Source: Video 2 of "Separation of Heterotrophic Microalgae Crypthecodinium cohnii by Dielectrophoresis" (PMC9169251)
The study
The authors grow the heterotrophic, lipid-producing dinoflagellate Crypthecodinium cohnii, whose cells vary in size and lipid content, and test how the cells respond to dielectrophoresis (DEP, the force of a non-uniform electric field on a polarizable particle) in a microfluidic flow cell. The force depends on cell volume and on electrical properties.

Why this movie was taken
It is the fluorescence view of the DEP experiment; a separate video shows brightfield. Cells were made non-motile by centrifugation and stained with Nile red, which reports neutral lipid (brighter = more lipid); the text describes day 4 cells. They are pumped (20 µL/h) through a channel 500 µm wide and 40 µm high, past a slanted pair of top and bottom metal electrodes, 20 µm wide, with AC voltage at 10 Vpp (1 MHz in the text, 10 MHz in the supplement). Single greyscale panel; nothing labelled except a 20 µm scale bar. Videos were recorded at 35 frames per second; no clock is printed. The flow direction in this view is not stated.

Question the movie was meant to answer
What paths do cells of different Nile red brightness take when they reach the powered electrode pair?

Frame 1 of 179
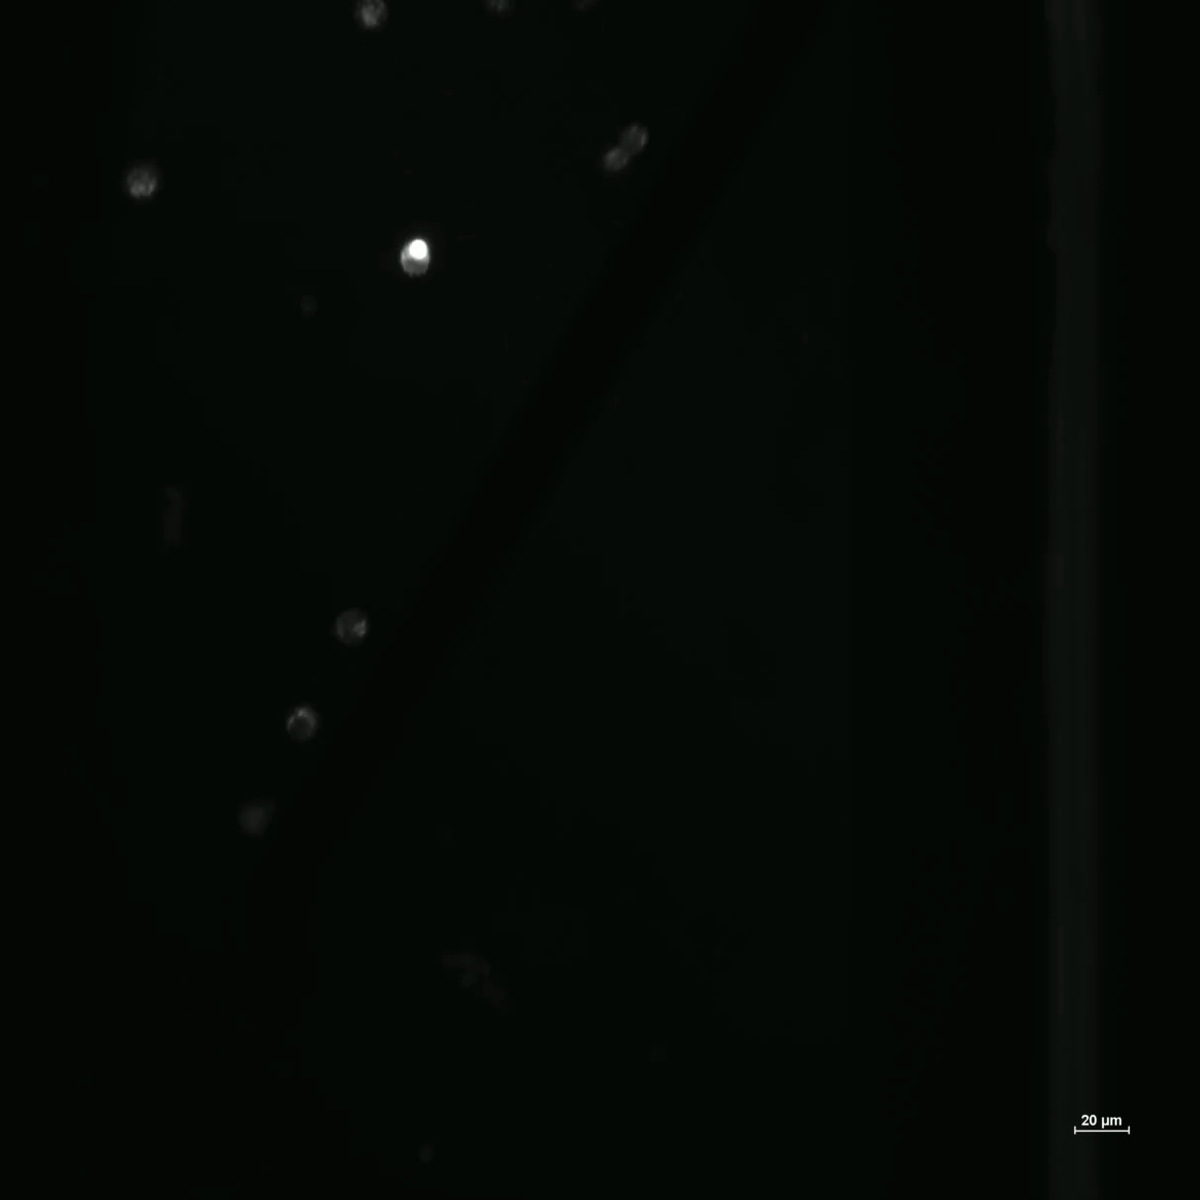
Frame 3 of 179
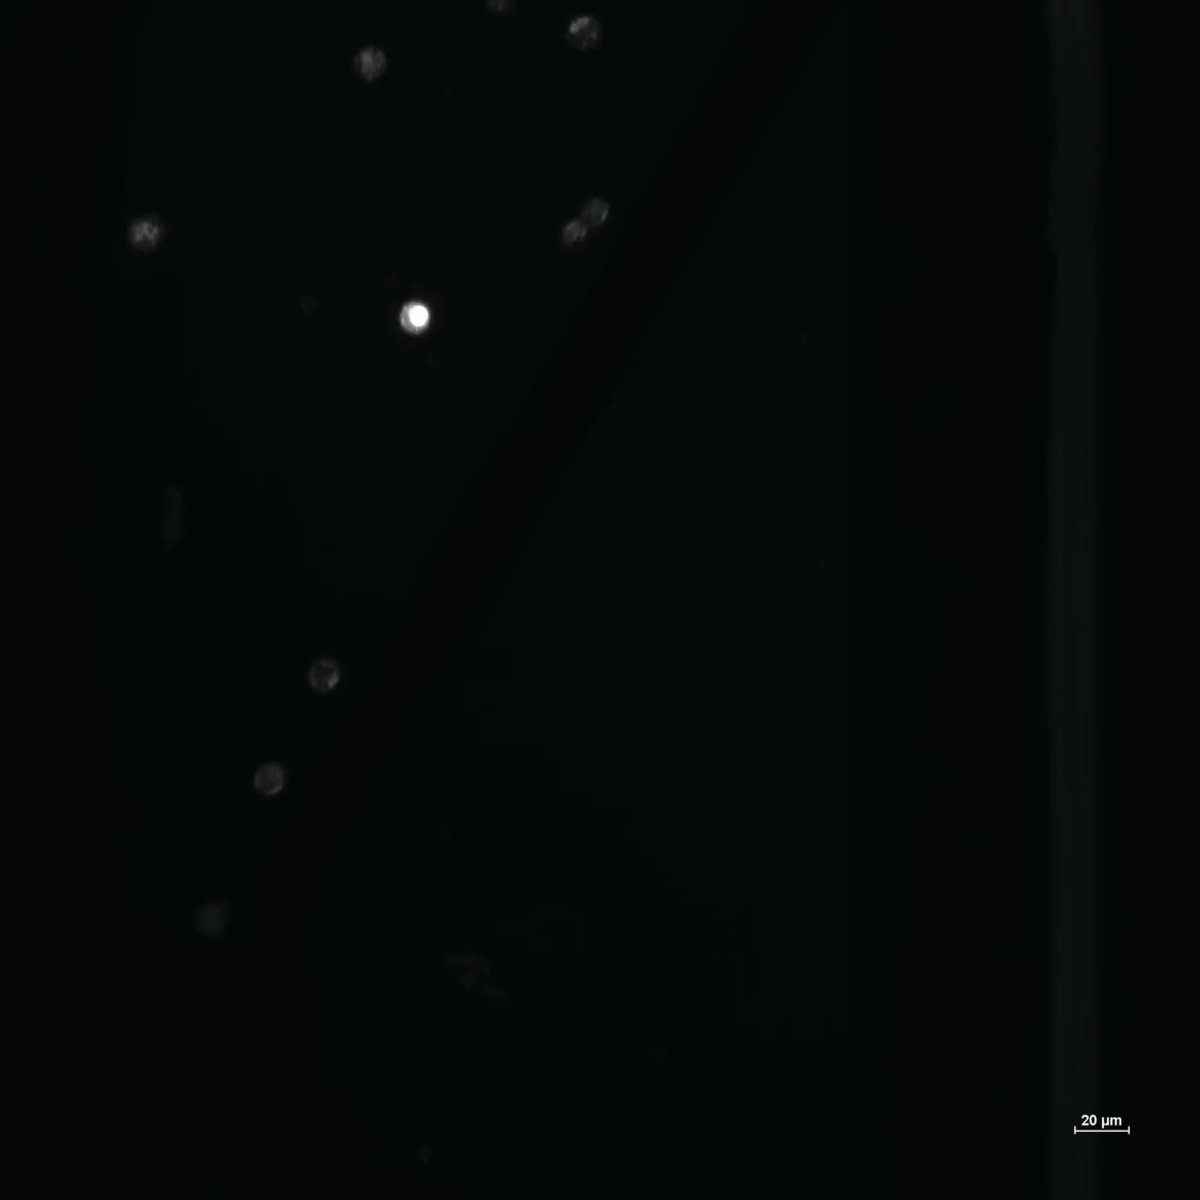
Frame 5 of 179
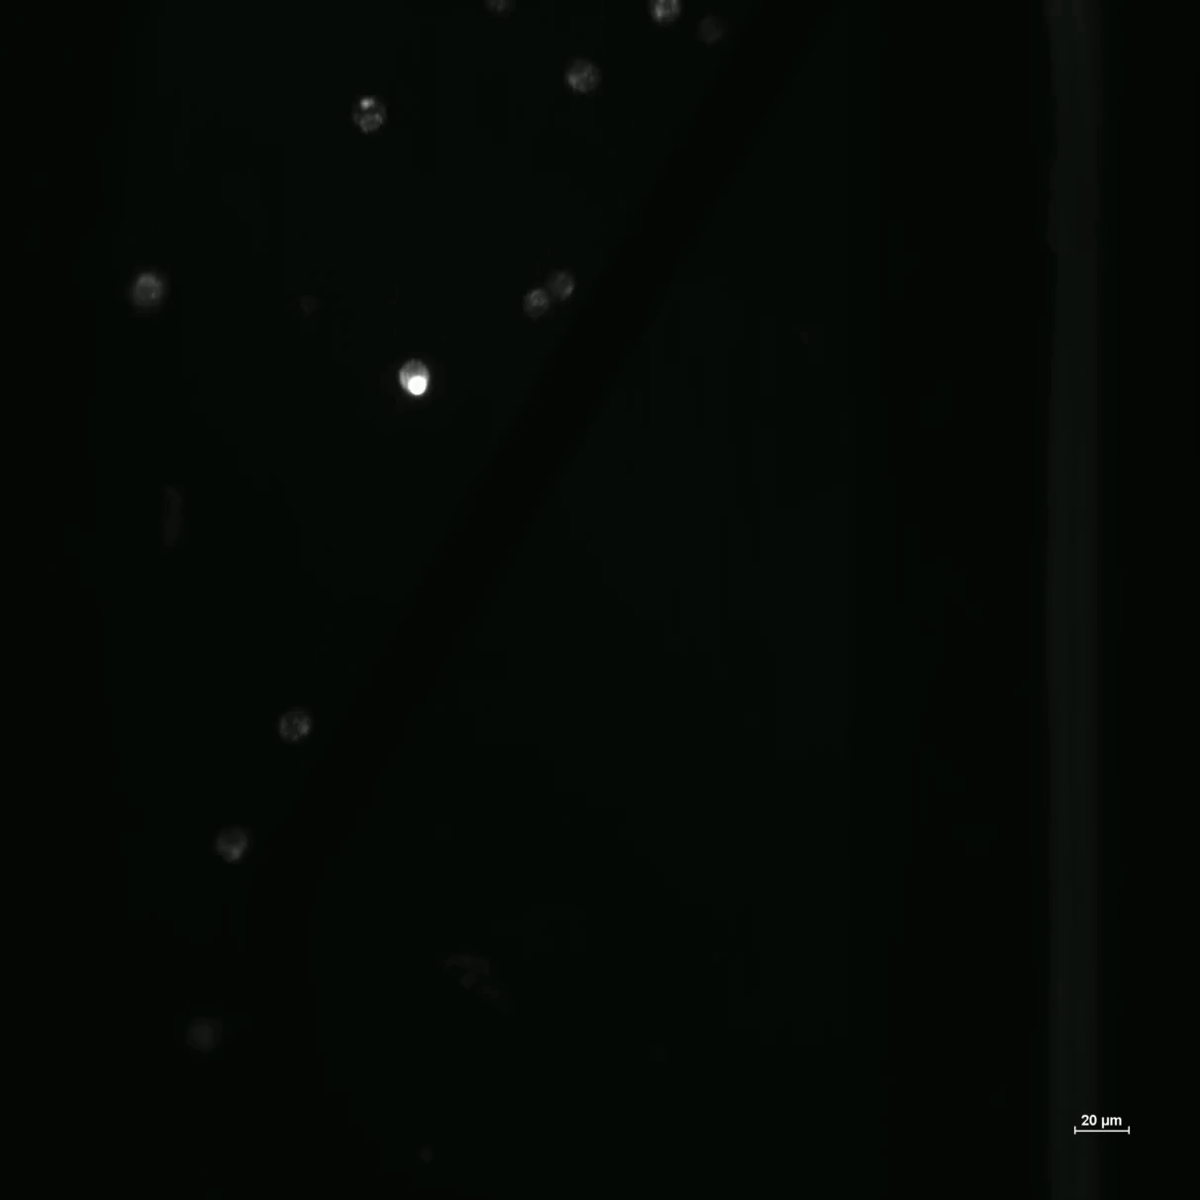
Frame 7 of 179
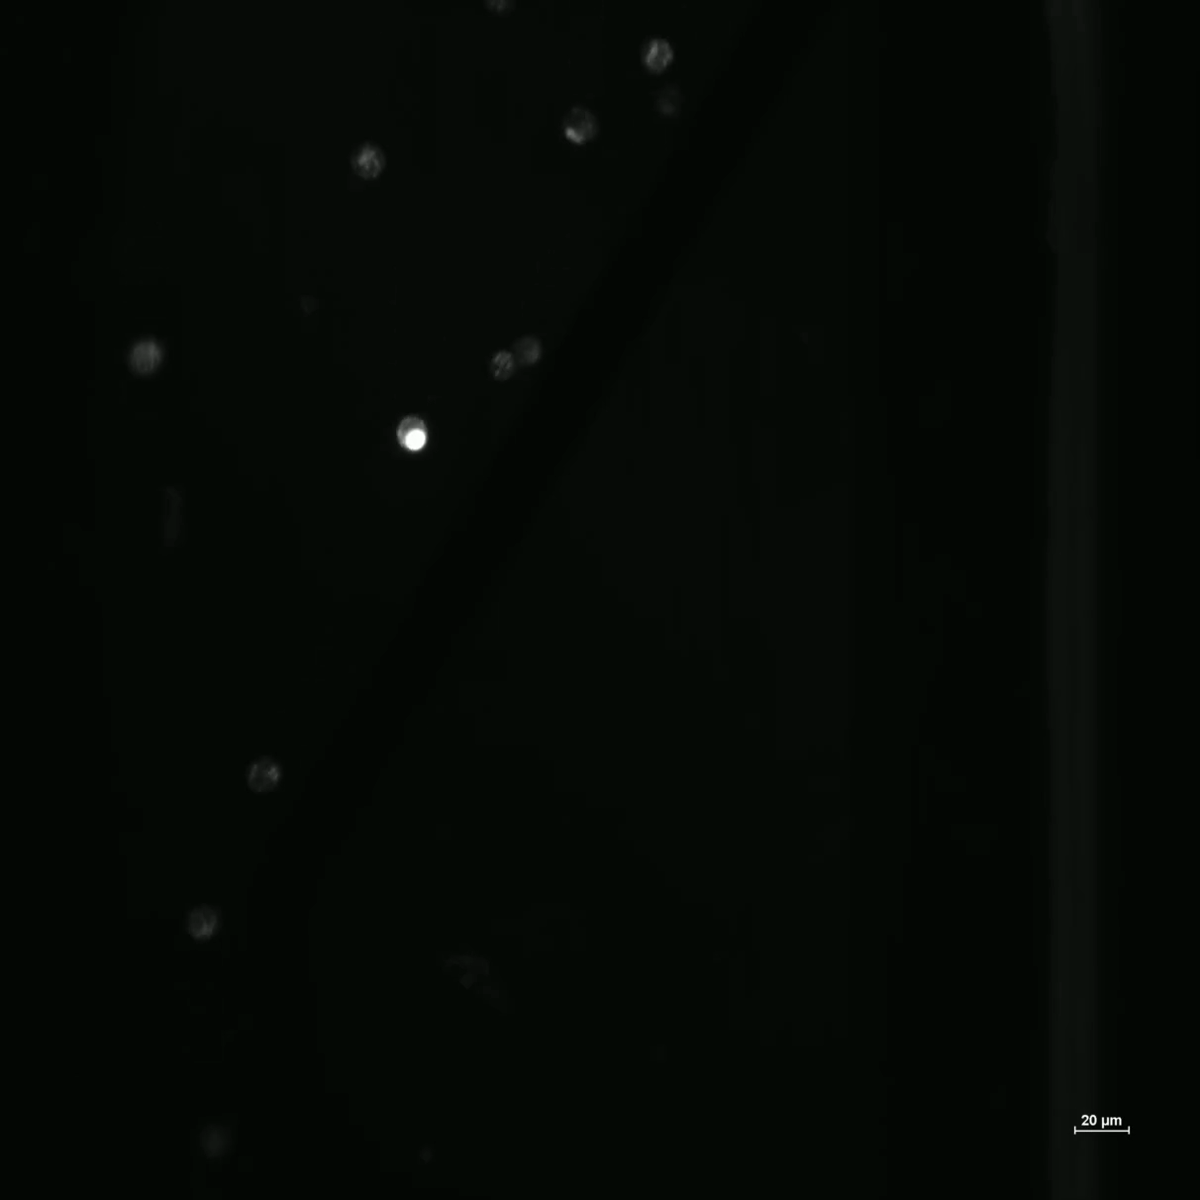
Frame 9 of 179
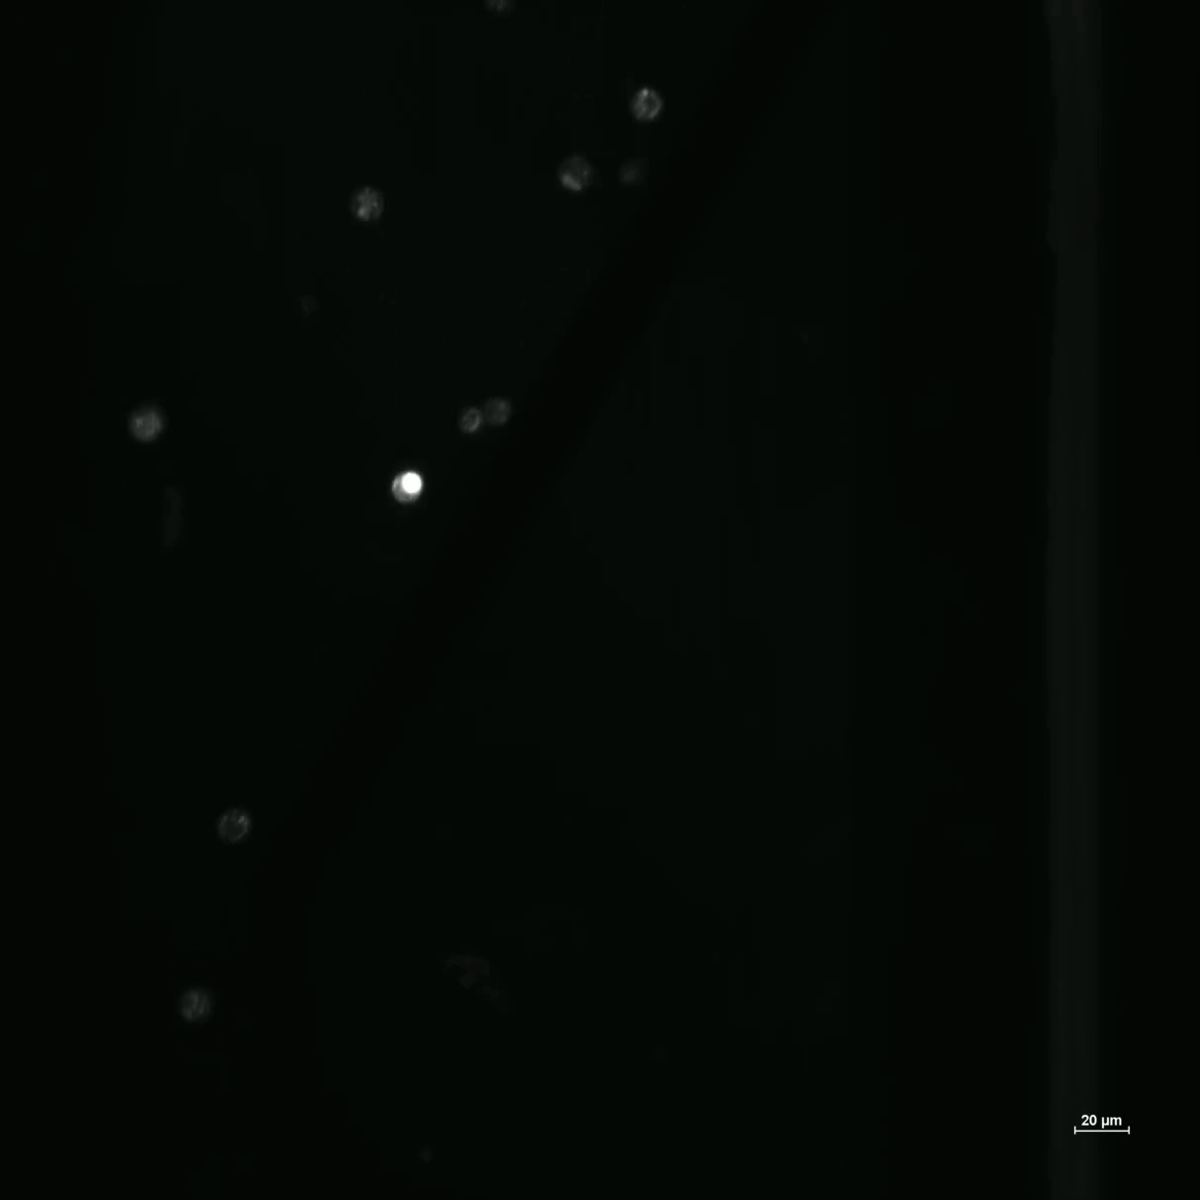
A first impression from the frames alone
Lipid globules act as rotation markers; cells keep tumbling at about one turn per 10 frames even while the field steers them. Seen: in the first lipid-rich cell the globule is at the upstream end in frame 1, downstream end in 5-7, upstream in 9-13, downstream in 16-18, upstream in 23 and downstream in 27-28. The second is upstream, downstream, upstream, downstream, upstream in frames 67, 72, 77, 82, 87 (still downstream in 74). The third appears to alternate similarly in 138-163. Known: a sphere in shear turns at half the shear rate. Inference: speed divided by rotation rate, which does not depend on frame-rate errors, puts the approaching cells roughly one cell radius from a wall, so they nearly graze it. If the field simply lifted or lowered them toward mid-height as they sped up, rotation should slow, yet no clear slowing is seen. The electrically asymmetric interior also does not lock the cell in one orientation. Sampling is coarse for the third cell, so its period could be aliased.

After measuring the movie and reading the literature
Steered algal cells keep rolling with the flow
Three of three algal cells carrying one bright oil globule keep tumbling about once every ten frames, in the direction set by the flow, while an electric field slides them along an electrode; whether they are also lifted off the channel wall is likely in two cells but not proven.

What could not be tested comes first: there is no voltage-off movie and no depth imaging, so anything about height is inferred.

Three lipid-rich Crypthecodinium cells each carry an off-centre Nile red body that shows which way the cell faces. I followed it in every frame after dropping seven repeats. The reader's observation holds in 3 of 3 cells: one turn per about 9-12 frames, from the approach through the slide. It cannot be widened to every cell. A period is detectable in 7 of 21 tracks here and in 3 of 6 cells of the brightfield movie; the rest gave none.

The likely cause is the flow. While sliding at about 29 degrees to the flow, the globules in 3 of 3 cells swing along the flow to within 5 degrees. Rolling along the electrode edge would tilt that axis. The field does not lock these three cells in one orientation.

Speed divided by rotation rate, free of frame-rate error, is 13-20 um on approach, placing centres about 5.5-7.7 um from a wall for radii of about 5.4-6.2 um. Near-grazing is supported, with noisy values in cell 3.

The reader next argued that lift would visibly slow rotation. An approximate wall model says otherwise: leaving the wall releases drag on rotation while shear weakens, so rotation hardly changes while speed nearly doubles. The ratio rises to 27-28 um in 2 of 3 cells, beyond tracking noise; in cell 3 the rise is not significant. Cell 1's main step comes late in or beyond the slanted part. Only cell 2 also shows a focus swap that suggests motion through the focal plane. Cell 1 does slow at the end, by about 18%.

One comparison went against lift. If sliding raised cells generally, sliders should gain more speed than cells moving straight. They do not: the median gain is 1.03 in 19 sliding tracks and 1.17 in 9 straight ones. Faster local flow may explain part of the acceleration, though it would not change the speed/rotation ratio. I therefore put lift at about 60%, for two cells.

The source text and every figure of the DEP experiment (5, 6, 7, 8, 10) show trajectories, schematics or counts, not rotation or height. The physics is known: near-wall rotation (PMC4968475), shear rolling of flowing cells (PMC9406712), and negative DEP raising and speeding cells (PMC11674913). What remains is a small new case: rotation followed during DEP deflection, usable as a height gauge if checked with the voltage off.

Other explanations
1. Cells stay at one height and the local flow is faster downstream. For: straight tracks also speed up, median 1.17. Against: this would raise rotation in step and leave speed/rotation unchanged, yet it nearly doubles in 2 of 3 cells; electrodes are only 130 nm thick. About 20% as the main cause of the speed-up; a partial share is likely.
2. A force-held cell slips relative to the fluid, so speed/rotation misreads height. Not tested. About 15%.
3. Rolling along the electrode edge or electrorotation. Against: flow-set axis in 3 of 3 and similar rate before the electrode. About 5%.
4. Residual flagellar spinning. Cells were centrifuged to lose motility. About 2%.
5. Sampling or repeated frames. Removed; motion otherwise smooth. About 1%.
6. Cell 2's sharpness swap comes from globule shape or neighbours. About 25%; it is not repeated in cell 3, and cell 1 is saturated.

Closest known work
Nearest: PMC4968475 (opened), translation and rotation of spheres near a channel wall, computed and measured, plus published lymphoid cells timed from surface marks. Same: rotation with speed near a wall. Differs: no electric field or steering. It reports that the Goldman wall model under-predicts rotation, which weakens the heights here.
PMC11674913 (opened): negative DEP raises cells in parabolic flow and speeds them up. Same: lift read from speed. Differs: coplanar electrodes, no rotation in the passages read.
PMC9406712 (opened): flowing cells rotate by shear or by rolling on a side wall, used for tomography. Differs: no DEP.
PMC7570220 and PMC3540069 (abstracts only): slanted top/bottom DEP separation of blood cells; self-rotation in an AC field.
Left as new: rotation followed while a cell is being deflected by DEP, with its axis staying on the flow, in three cells.

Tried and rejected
Tracking scripts failed on indexing and one on memory after its numbers printed. The first Video 1 self-similarity scan had four tracks and a best lag at the range edge; redone in a check.
The 35 fps rate as a clock was rejected: about 21 rad/s is near the nominal wall maximum of 22, and 60 px/frame = 737 um/s exceeds the nominal mid-channel 439. At 24 unique frames/s it is 14.4 rad/s and 505 um/s, closer but still above.
Speed-up as evidence of lift by itself was rejected after the straight-track comparison. Cell 1's sharpness was not used (saturated).

